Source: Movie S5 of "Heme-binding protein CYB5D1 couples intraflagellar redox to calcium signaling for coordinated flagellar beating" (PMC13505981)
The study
The authors ask how CYB5D1, a radial spoke protein with a heme-binding domain, redox state and calcium relate to the beating of the cell's two flagella. They compare wild type, a null mutant and a point mutant.

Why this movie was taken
It is one of a set imaging flagellar calcium in cells held in 1% agarose, here with 0.4 mM t-BOOH (an oxidant) plus 1 mM EGTA, which chelates calcium outside the cell to about 150 nM. Left: CC125 (wild type). Middle: cyb5d1 (null). Right: D58G (cyb5d1 expressing CYB5D1 with the D58G change). All carry the calcium sensor MatryoshCaMP6s anchored along the flagellar axoneme by a Kelch domain; green is presumably its GCaMP6s signal, brighter when calcium rises. The printed clock runs from 0 to 26.3 s, about 0.33 s per frame. Each panel has its own scale bar; lengths are not given. The flagella are not labelled cis (nearer the eyespot) or trans.

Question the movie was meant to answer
With oxidant present and outside calcium chelated, does the flagellar calcium signal change over time, and does it differ between strains or between the two flagella of a cell?

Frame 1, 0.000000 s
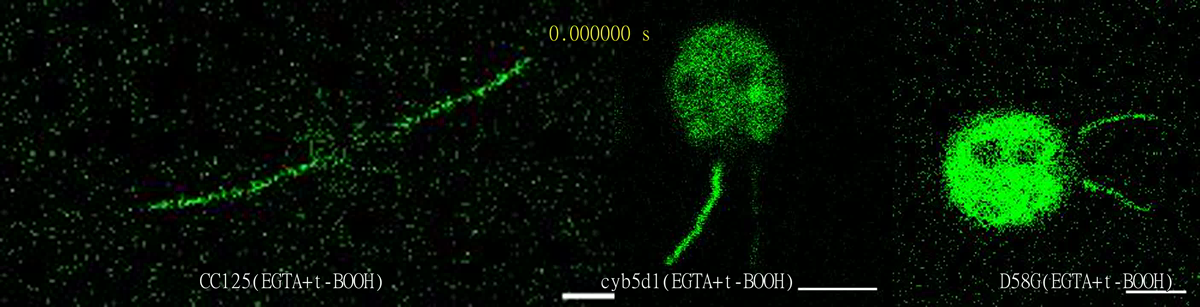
Each Chlamydomonas cell swims with two flagella, whose dyneins bend a scaffold of nine outer microtubule doublets around a central pair. Radial spokes, which include CYB5D1, relay control signals to those motors. In other work, submicromolar calcium shifts the balance between cis and trans flagella, and larger calcium entry through flagellar channels switches the waveform. Here an oxidant challenges the cell while EGTA holds outside calcium near 150 nM, close to typical resting levels inside cells. The inward gradient is therefore small, and the test is whether flagellar calcium still changes, and whether that depends on CYB5D1 or its D58 residue.

At the start, the wild-type cell carries a similar, weak sensor signal along both flagella, which extend to opposite sides of a barely visible cell apex. The D58G flagella are also both faint and roughly matched. The cyb5d1 cell is strikingly unequal: one flagellum glows along its visible length while its partner barely exceeds background. That may mean higher calcium in one flagellum, but unequal sensor loading or a partner lying out of focus could also explain it. The cell-body glow probably mixes unanchored sensor with autofluorescence. Brightness is safest compared within a cell, since imaging settings may differ between panels.

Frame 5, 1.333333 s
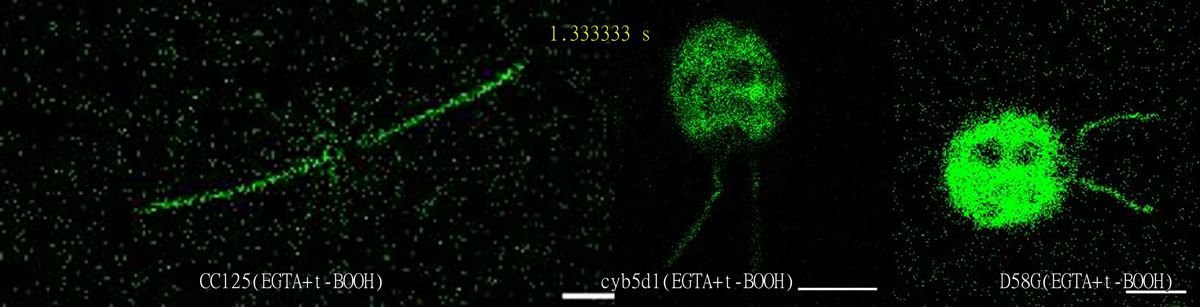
The cyb5d1 cell is clearing a calcium elevation from one flagellum. Its bright flagellum dims progressively, base and shaft together, to about a fifth of its starting signal over 1.3 s, ending at roughly twice its faint partner. The first note's idea of unequal sensor loading now looks unlikely as the main cause of the asymmetry, since loading could not even out this fast. Bleaching is also a poor fit, because the partner and cell body hold steady. A focus shift is unlikely too, because the flagellum keeps the same curve and fades evenly along it.

The recording therefore probably began during or after a calcium rise confined to one flagellum. Pumps, buffering and diffusion into the cell body could remove the calcium. GCaMP6s releases calcium slowly, so the true fall may have been faster. With little calcium outside, the source of the rise remains open.

The wild-type and D58G flagella only flicker around their weak starting levels, with no sustained change in either member of the pair.

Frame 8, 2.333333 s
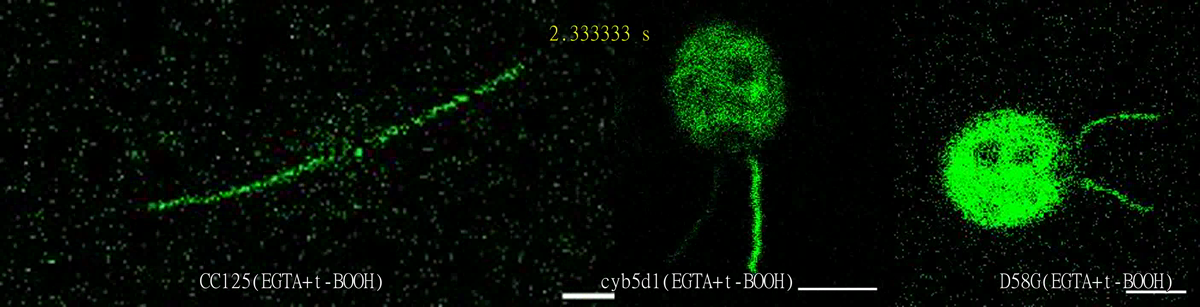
In the cyb5d1 cell, the second flagellum now fires its own calcium elevation, while the first keeps fading. The previously faint partner stays dim through 2.0 s, then is bright from base to tip one frame later, so the rise takes no more than about 0.33 s, much faster than the first flagellum's decline. The partner therefore carries ample sensor, and because its position barely changes, a focus shift is an unlikely cause.

The two flagella evidently switch calcium on separately, and the cell body shows no matching rise. Channels opening along the flagellum could do this, as could entry at the base with fast spread, since the rise is too quick here to show a direction. EGTA removes most of the concentration gradient, but a negative membrane potential would probably still pull calcium inward; release from internal stores is another possibility.

Wild-type and D58G flagella still show only flicker, so in these three cells the spiking is confined to the null.

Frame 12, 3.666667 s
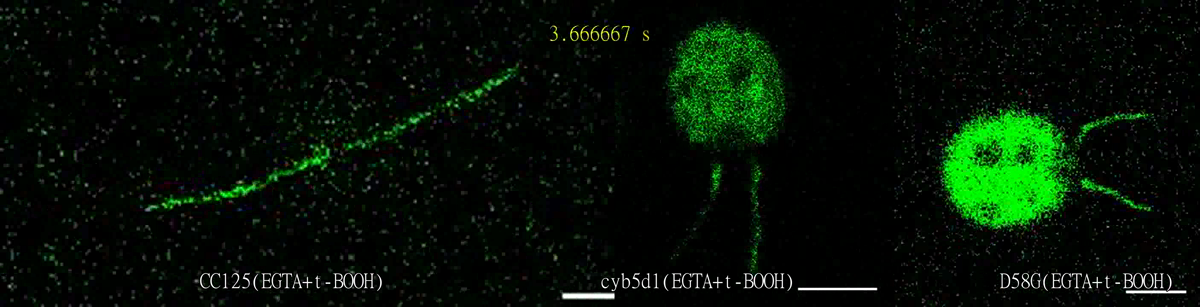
In the cyb5d1 cell, the second flagellum clears its calcium while the first begins a new elevation, this time visible only near its base. The second flagellum stays bright for about a third of a second after firing, then fades along its visible length to a fraction of its peak by 3.67 s. This repeats the fast-rise, slow-fall pattern, with GCaMP6s release probably stretching the decline. The first flagellum remains dim through 3.33 s; one frame later its proximal stretch is bright and the distal shaft still faint.

That gradient favours entry or release near the base, followed by spread toward the tip, over channels opening uniformly along the shaft. Line-by-line scanning during a rapid change could also create such a boundary, so the next frame matters. The first flagellum can evidently fire again, with external calcium still buffered low, but two onsets cannot establish true alternation.

Wild-type and D58G flagella show only flicker.

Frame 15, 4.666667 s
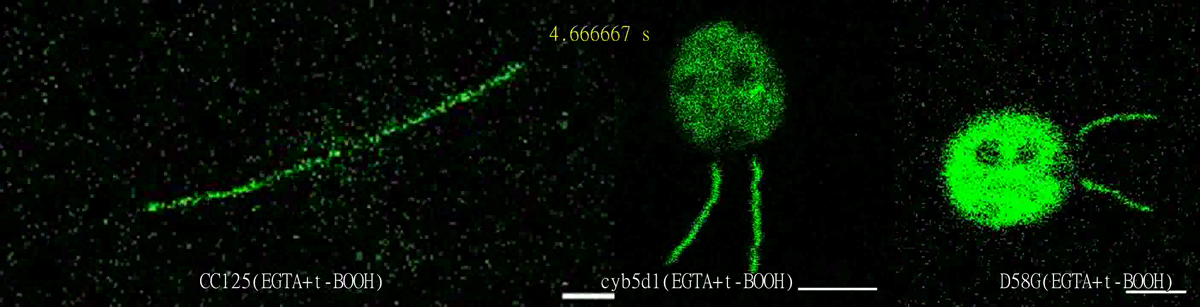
In the cyb5d1 cell, both flagella now carry high calcium together for the first time, having fired one after the other. The first flagellum's basal elevation weakens by 4.0 s without visibly filling the shaft. At 4.33 s the same flagellum is bright from base to tip while its partner is near its dimmest, and one frame later the partner fires along its whole visible length.

The basal signal persists in the same place for two frames, so a scanning boundary is unlikely. Its fading also weakens my earlier reading of a front spreading to the tip: it was probably a local, failed event, perhaps below the threshold for a flagellum-wide spike.

The overlap rules out strict alternation. Onsets no more than about 0.7 s apart could reflect a shared trigger, such as a membrane voltage change, or chance. The cell body still shows no matching rise.

Wild-type and D58G flagella only flicker.

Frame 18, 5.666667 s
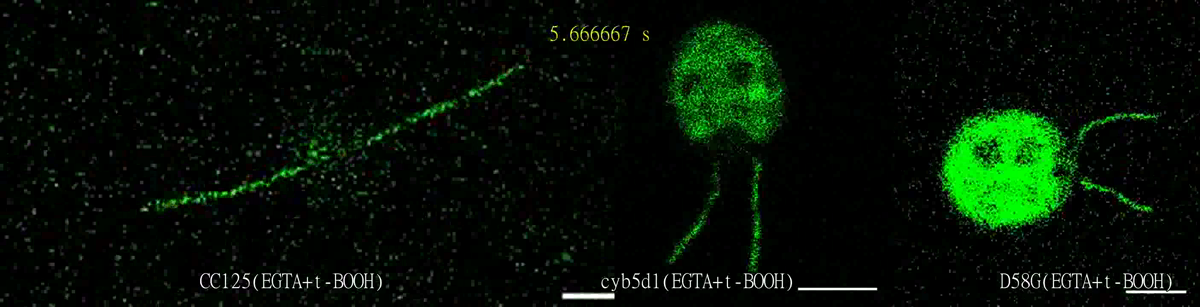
In the cyb5d1 cell, both flagella clear their overlapping calcium elevations in the order they fired, and the first is already starting a new one. The first flagellum is dimmer one frame after the overlap and down to about a third of its peak by 5.33 s. Its partner stays bright through 5.0 s, then fades along its visible length to about half by 5.67 s. Even if one trigger started both spikes, each flagellum apparently ends its elevation on its own schedule, with slow GCaMP6s release stretching both falls.

At 5.67 s the first flagellum's distal shaft has brightened again while the stretch nearest the cell body is still fading. A new elevation beginning toward the tip would look like this. So would a fast rise along the whole flagellum that the line-by-line scan caught partway, with the distal part recorded last. The curve of the flagellum is unchanged, so a tilt out of focus is unlikely. The cell body shows no sustained rise, though a small efflux could be lost in its volume.

Wild-type and D58G flagella still only flicker.

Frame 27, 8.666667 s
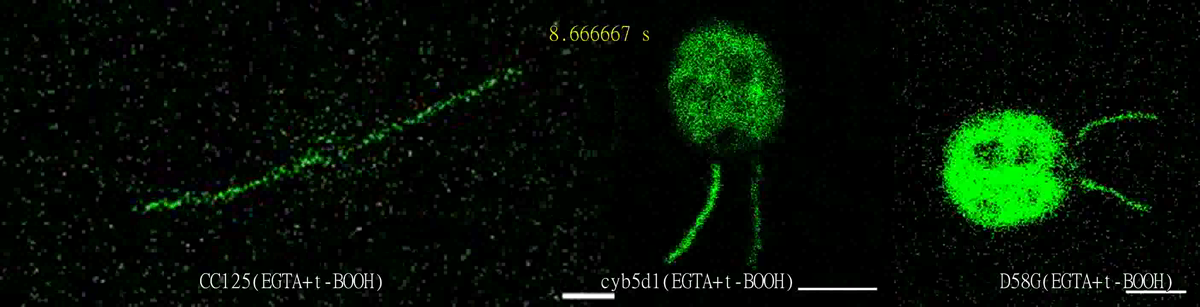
In the cyb5d1 cell, the flagella keep firing repeated calcium spikes, now taking turns. The first flagellum is bright from base to tip at 6.0 s while its partner is still fading. The partner starts at 6.67 s and is bright along its whole length by 7.0 s, when the first has fallen to less than half. The first starts again at 8.33 s and is bright throughout at 8.67 s. Each partner now follows the other by 0.7 to 1.7 s rather than one frame, so this looks more like two loosely coupled or independent excitable compartments than one shared trigger.

The spikes at 6.67 and 8.33 s appear first in the distal shaft, for a single frame, with the base still dim. They may begin toward the tip, where other work places the voltage-gated channel CAV2 (PMC9891718). But a top-to-bottom scan would record the tip last and could catch a fast whole-length rise partway, so the direction stays open. The first flagellum's base dims ahead of its distal shaft after 6.33 s but brightens fully with each spike, which argues against a lasting tilt out of focus.

The cell body shows no matching rise. Wild-type and D58G flagella still only flicker, so this D58G cell does not reproduce the null's spiking.

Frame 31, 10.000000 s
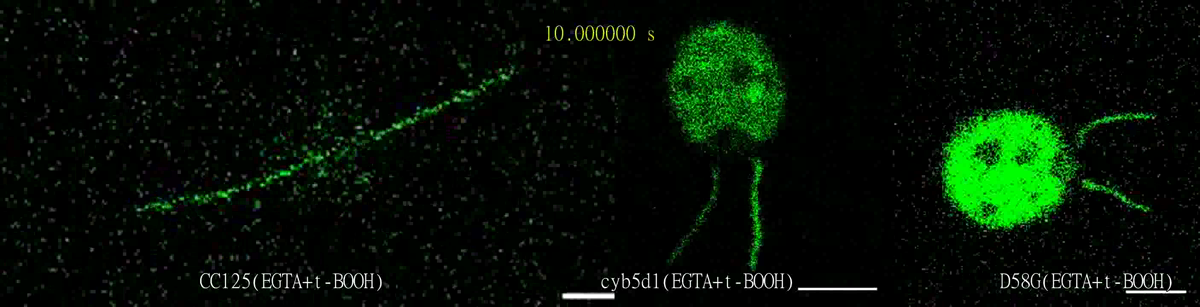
In the cyb5d1 cell, the second flagellum fires another calcium spike while the first clears its own. The partner stays at about a third of its peak through 9.0 s, is bright from base to tip one frame later, and by 10.0 s has lost about a quarter of that signal. Its last four whole-length spikes (2.33, 4.67, 7.0 and 9.33 s) are each about 2.3 s apart, a strikingly even spacing. That suggests the flagellum must recover between spikes, perhaps through channel recovery or calcium removal, though four onsets are too few to prove a rhythm.

The first flagellum fades along its whole visible length to a weak level by 10.0 s, and its base does not clearly dim first, which fits removal along the shaft. Its curve stays the same from bright to dim, so this calcium fall brings no visible change of bend in a flagellum that is not beating here.

The cell body shows no matching rise, and wild-type and D58G flagella still only flicker.

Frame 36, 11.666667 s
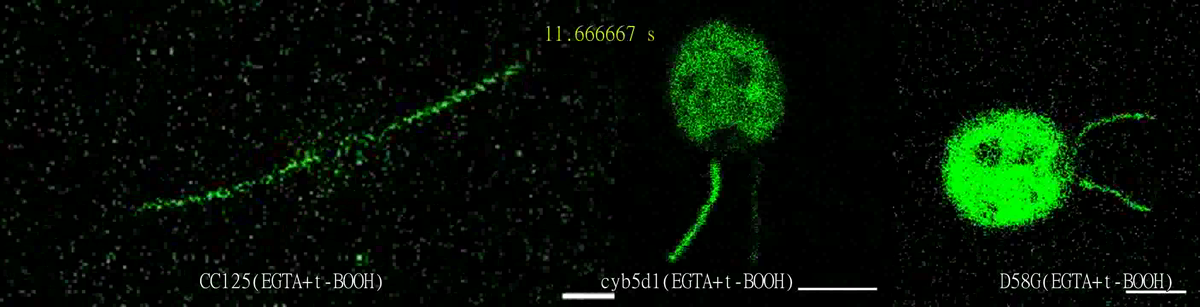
In the cyb5d1 cell, both flagella clear their calcium to a shared low state for the first time, and the first flagellum then fires alone. The second flagellum fades along its visible length from 10.0 s, and by 11.33 s both are near background. One frame later the first is bright from base to tip while its partner stays dim. A rising or high signal in the partner therefore did not immediately precede this spike, which favours a trigger within the firing flagellum, although an unseen voltage change or a delayed signal remains possible.

The first flagellum's whole-length spikes since 4.33 s are spaced by about 1.7 s, then 2.3 to 2.7 s, then 3 to 3.3 s. Falling available calcium or slower channel recovery could lengthen the gaps, but so could chance. Its partner's spikes have kept an even spacing, so any such change would be local to one flagellum.

The cell body shows no matching rise, and wild-type and D58G flagella still only flicker.

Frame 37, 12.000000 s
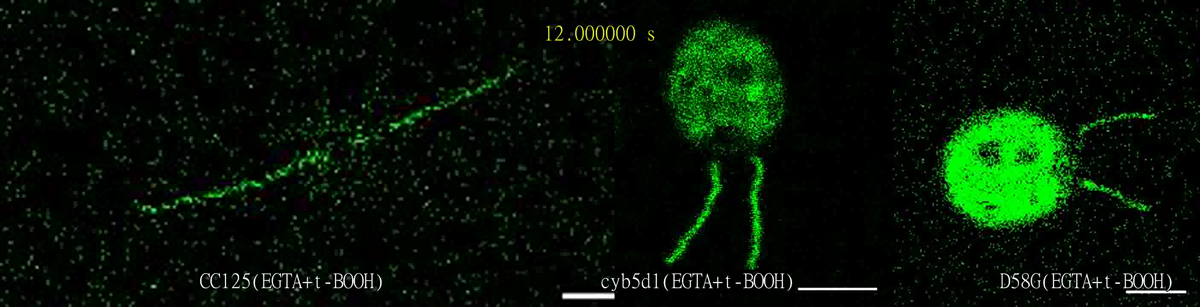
In the cyb5d1 cell, the second flagellum fires one frame after the first, so both again carry high calcium together. The partner goes from near background to bright from base to tip while holding its position and shape, and the first is still at its peak.

The same flagellum led by one frame in the earlier overlap at 4.33 to 4.67 s. This time both were quiet beforehand, which makes a shared trigger or a quick signal from one flagellum to the other more plausible than I allowed in the last note, although the lag at other spikes has varied and chance remains possible.

The second flagellum's latest gap is about 2.7 s, one frame longer than its earlier gaps of about 2.3 s, and so has not clearly lengthened like the first's. That argues against a cell-wide loss of available calcium and favours separate recovery in each flagellum.

The cell body shows no matching rise; wild-type and D58G flagella only flicker.

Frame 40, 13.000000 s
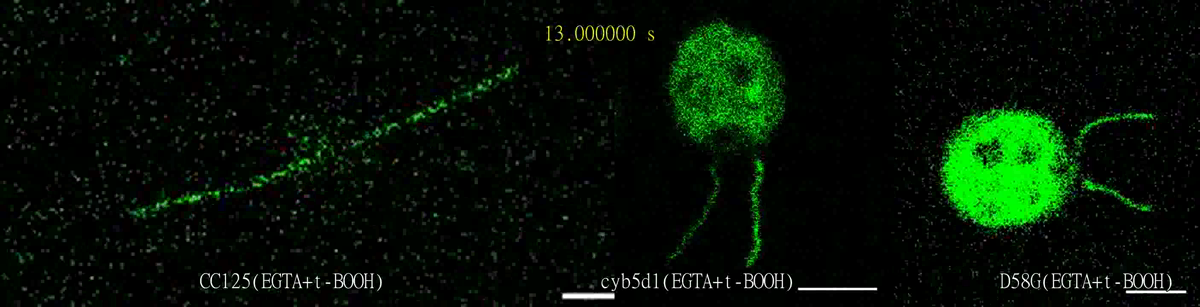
In the cyb5d1 cell, the two flagella clear their overlapping calcium elevations one after the other, and neither fires again. The first flagellum, which led by one frame, fades along its whole visible length from 12.33 s and is weak by 13.0 s. Its partner stays near full brightness through 12.67 s and has fallen to about 60% at 13.0 s.

The one-frame lead does not fully account for this gap, because the second holds its peak for longer. Once its fall begins, however, it loses signal about as fast as the first did, by roughly 40% per frame. The second flagellum therefore probably takes in calcium for longer, or reaches a higher peak that keeps the sensor filled, rather than removing calcium more slowly. Such matched falls could be set by GCaMP6s itself, whose signal decays at about 1 to 5 per second in other work (PMC5138832), so they say little about the pumps. Even if a shared trigger started both spikes, each flagellum apparently sets its own spike duration.

The cell body shows no matching rise, and wild-type and D58G flagella still only flicker.

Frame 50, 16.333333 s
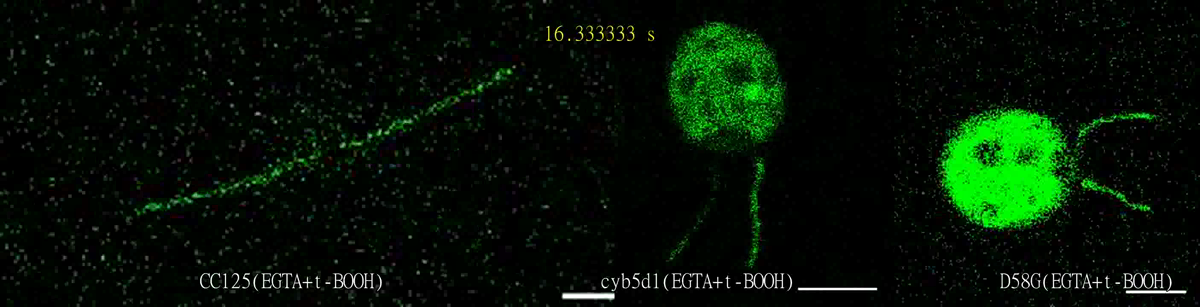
In the cyb5d1 cell, the second flagellum fires two more calcium spikes while its partner stays mostly quiet. Its fading signal is restored from base to tip by 13.67 s, drops by 14.67 s, brightens in the distal shaft at 15.0 s, is bright throughout by 15.33 s and is falling by 16.33 s. The gaps between whole-length onsets are now about 1.7 s each, so the earlier spacing of about 2.3 s was neither a fixed rhythm nor a minimum recovery time. Each new spike starts before calcium has fully cleared.

The first flagellum has shown no whole-length spike for over 4 s, its longest silence. It is not wholly inactive: its distal shaft brightens weakly at 15.33 s and again at 16.0 s, each time without filling the base. These look like small local events near the tip that fail to spread. Two unanswered spikes argue against obligatory coupling or a trigger that always fires both. One flagellum is speeding up as the other falls quiet, which supports locally set excitability, perhaps through its own channels or redox state.

The cell body shows no matching rise; wild-type and D58G flagella only flicker.

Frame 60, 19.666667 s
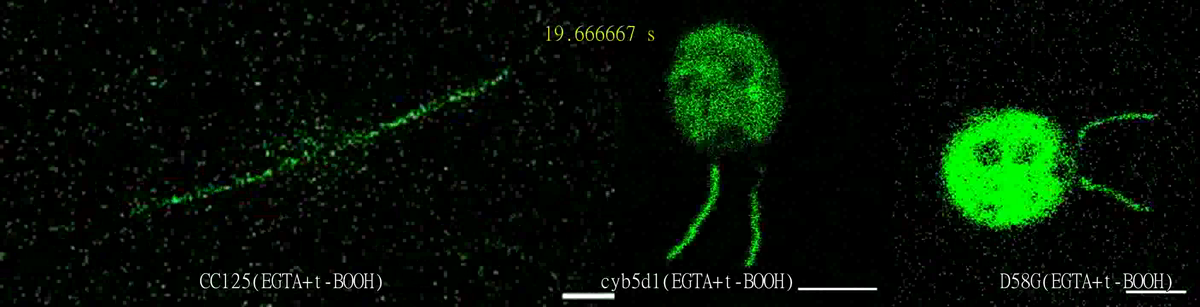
In the cyb5d1 cell, the first flagellum ends its 5 s silence: it fires at 16.67 s, its partner follows one frame later at 17.0 s, and both fade nearly in step to 18.0 s. This is the same order and lag as the pairs at 4.33 and 11.67 s. The first fires again at 19.67 s, so its quiet spell was a pause, not a lasting loss of excitability.

The second flagellum then raises calcium twice, mainly in its distal two-thirds. That stretch brightens at 18.33 s, fades to less than half by 19.33 s, and rises again at 19.67 s in the same frame as the first flagellum's spike, while the base stays dim. The first of these elevations lasts several frames, too long for a scanning boundary. The base lit normally at 17.0 s and has hardly moved since, so a focus tilt is not obvious. Calcium probably enters or is released along the shaft itself, without having to spread from the base; CAV2 channels lie distally in other work (PMC9891718). With the first flagellum's earlier basal event, this suggests patches of membrane that can act locally.

The cell body shows no matching rise; wild-type and D58G flagella only flicker.

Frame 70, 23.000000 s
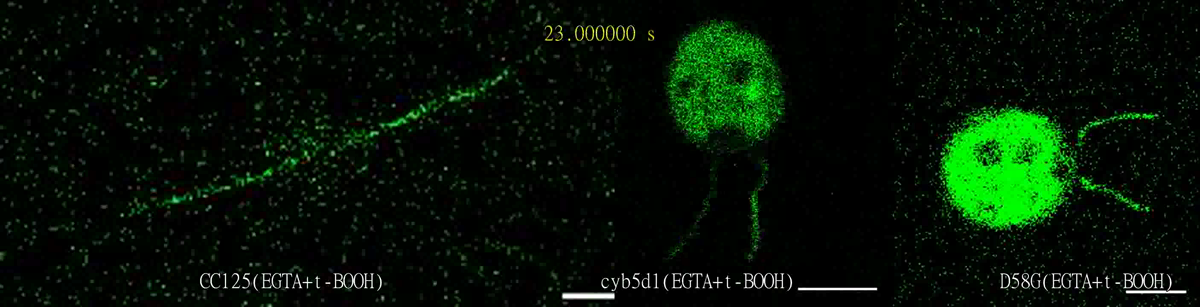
In the cyb5d1 cell, the flagella fire as a pair again, the first at 21.0 s and its partner at 21.33 s, after only partly clearing their previous elevations. The first flagellum fades along its length to 20.67 s, while its partner keeps a moderate signal confined mainly to its distal shaft. At 21.33 s the partner's dim base brightens at least fivefold within one frame without moving, so the base had been in focus and truly low in calcium. That supports a distal calcium source in the preceding seconds. Both flagella then fall nearly in step to weak levels at 22.33 s.

This repeats the order, first then second by one frame, seen at 4.33, 11.67 and 16.67 s, and strengthens the case for intermittent coupling, perhaps through membrane voltage, though chance remains possible. The first flagellum's gap of about 1.3 s also shows that its earlier lengthening gaps were not lasting fatigue. By 23.0 s the second flagellum keeps a weak signal along its middle shaft while its base dims and the first nears background.

The cell body shows no matching rise. The wild-type and D58G panels repeat one still picture after 19.67 s, so they report nothing about calcium here.

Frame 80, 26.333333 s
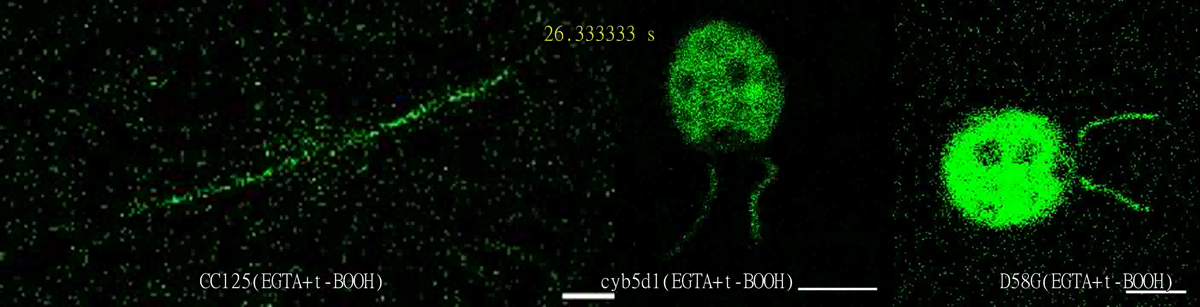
In the cyb5d1 cell, both flagella clear to weak levels, then the first fires and its partner follows. The first is near background at 23.67 s and bright from base to tip one frame later. The second lights its distal shaft at 24.33 s and most of its length by 24.67 s, with its base still dim, while the first is fading. The first also led by one frame at 4.33, 11.67, 16.67 and 21.0 s, which strengthens the case for intermittent coupling, though the second has also spiked alone.

At 25.67 s two smaller elevations appear together: the first flagellum brightens only near its base, and the second rises again along its shaft. Both are low by 26.33 s. Meanwhile the second's base bends into a deepening hook and its visible tip draws back toward the cell, so the flagellum is slowly changing posture, and focus may now affect its base and tip. The cell body shows no matching rise.

Wild-type and D58G flagella cannot be judged here, because their panels hold one still picture after 19.67 s. Over the time all three were recorded, repeated spiking occurred only in this null cell, so CYB5D1 may restrain flagellar calcium excitability; one cell per strain cannot establish that, or whether D58G protein does the same.

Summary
Chlamydomonas flagella are narrow compartments whose calcium helps set dynein-driven beating. In this movie the cyb5d1 null cell fires repeated flagellar calcium spikes despite buffered outside calcium, while wild-type and D58G flagella only flicker around weak signals for the 19.67 s they were recorded; after that their panels hold a still picture. In the null, one flagellum starts high and clears by 1.3 s; its partner fires at 2.33 s. Each whole-length spike usually rises within one or two frames, and once falling it decays with a time constant of about 0.6 s in both flagella, probably stretched by slow GCaMP6s release.

The second flagellum spikes every 2.3 s at first (2.33 to 9.33 s), then less evenly. From 13.67 to 15.33 s it fires twice while the first stays mostly quiet. The first leads close pairs at 4.33, 11.67, 16.67, 21.0 and 24.0 s, its partner following one frame later, and both are low by 26.33 s. The cell body brightens slowly over the movie but never with a spike. Each flagellum therefore seems separately excitable, perhaps with intermittent coupling. Entry through flagellar channels and removal by pumps, buffers and diffusion are probable, but not shown.

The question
Partly. Within these cells the answer is clear: flagellar calcium changes repeatedly in cyb5d1, with no sustained change in wild type or D58G up to 19.67 s. The two null flagella also differ from moment to moment: the first alone is bright at 0 s, both at 4.67 s, and mainly the second at 10.0 and 16.33 s. The partners in the other strains stay roughly matched.

Quiet wild-type flagella are expected here: in other work 1 mM EGTA abolished flagellar calcium fluctuations in cells with a normal CYB5D1 gene (PMC9891718), so the null is the exception. In the study's companion movies the null cell also spikes with EGTA alone, so the oxidant is not needed, and a D58G cell given t-BOOH without EGTA shows several-fold, slow elevations, so D58G is probably quiet here because outside calcium is low. These are single cells. Strain differences remain unproven, brightness cannot be compared safely between panels, and without cis/trans labels neither null flagellum can be assigned.

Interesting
1. Every one of the first flagellum's eight spikes after the start is followed by a rise in the second within 1 s, and five lead by one frame. Shuffling its intervals matches this in about 3% of trials for the 1 s window and 3 to 12% for the one-frame count. The second also spikes alone, and other work found no correlation between partner flagella (PMC9891718). Voltage or a basal signal may couple them weakly. Confidence is low to moderate; test with faster imaging, many cells and eyespot-based identification.

2. Some elevations stay local: basal in the first flagellum at 3.67 s, mainly distal in the second at 18.33 to 21.0 s. The second's dim base lit fully at 21.33 s without moving, so it was in focus, and confidence here is moderate. Channel patches, such as distal CAV2 (PMC9891718), could explain this. Single-frame distal-first onsets (6.67, 8.33, 15.0, 24.33 s) are weaker evidence, since a top-to-bottom scan would produce them; in a companion null cell lying with its tip upward, one such onset lit the base first. After 23 s the second's hooking base also changes focus. Test with the sensor's orange reference fluorescence, faster volume imaging and channel mutants.

3. Spikes persist with outside calcium near 150 nM and no visible cell-body rise. Voltage-driven entry or local release could supply them. Confidence in the spikes is high, in the source low; test with stronger chelation, channel blockers and store depletion.

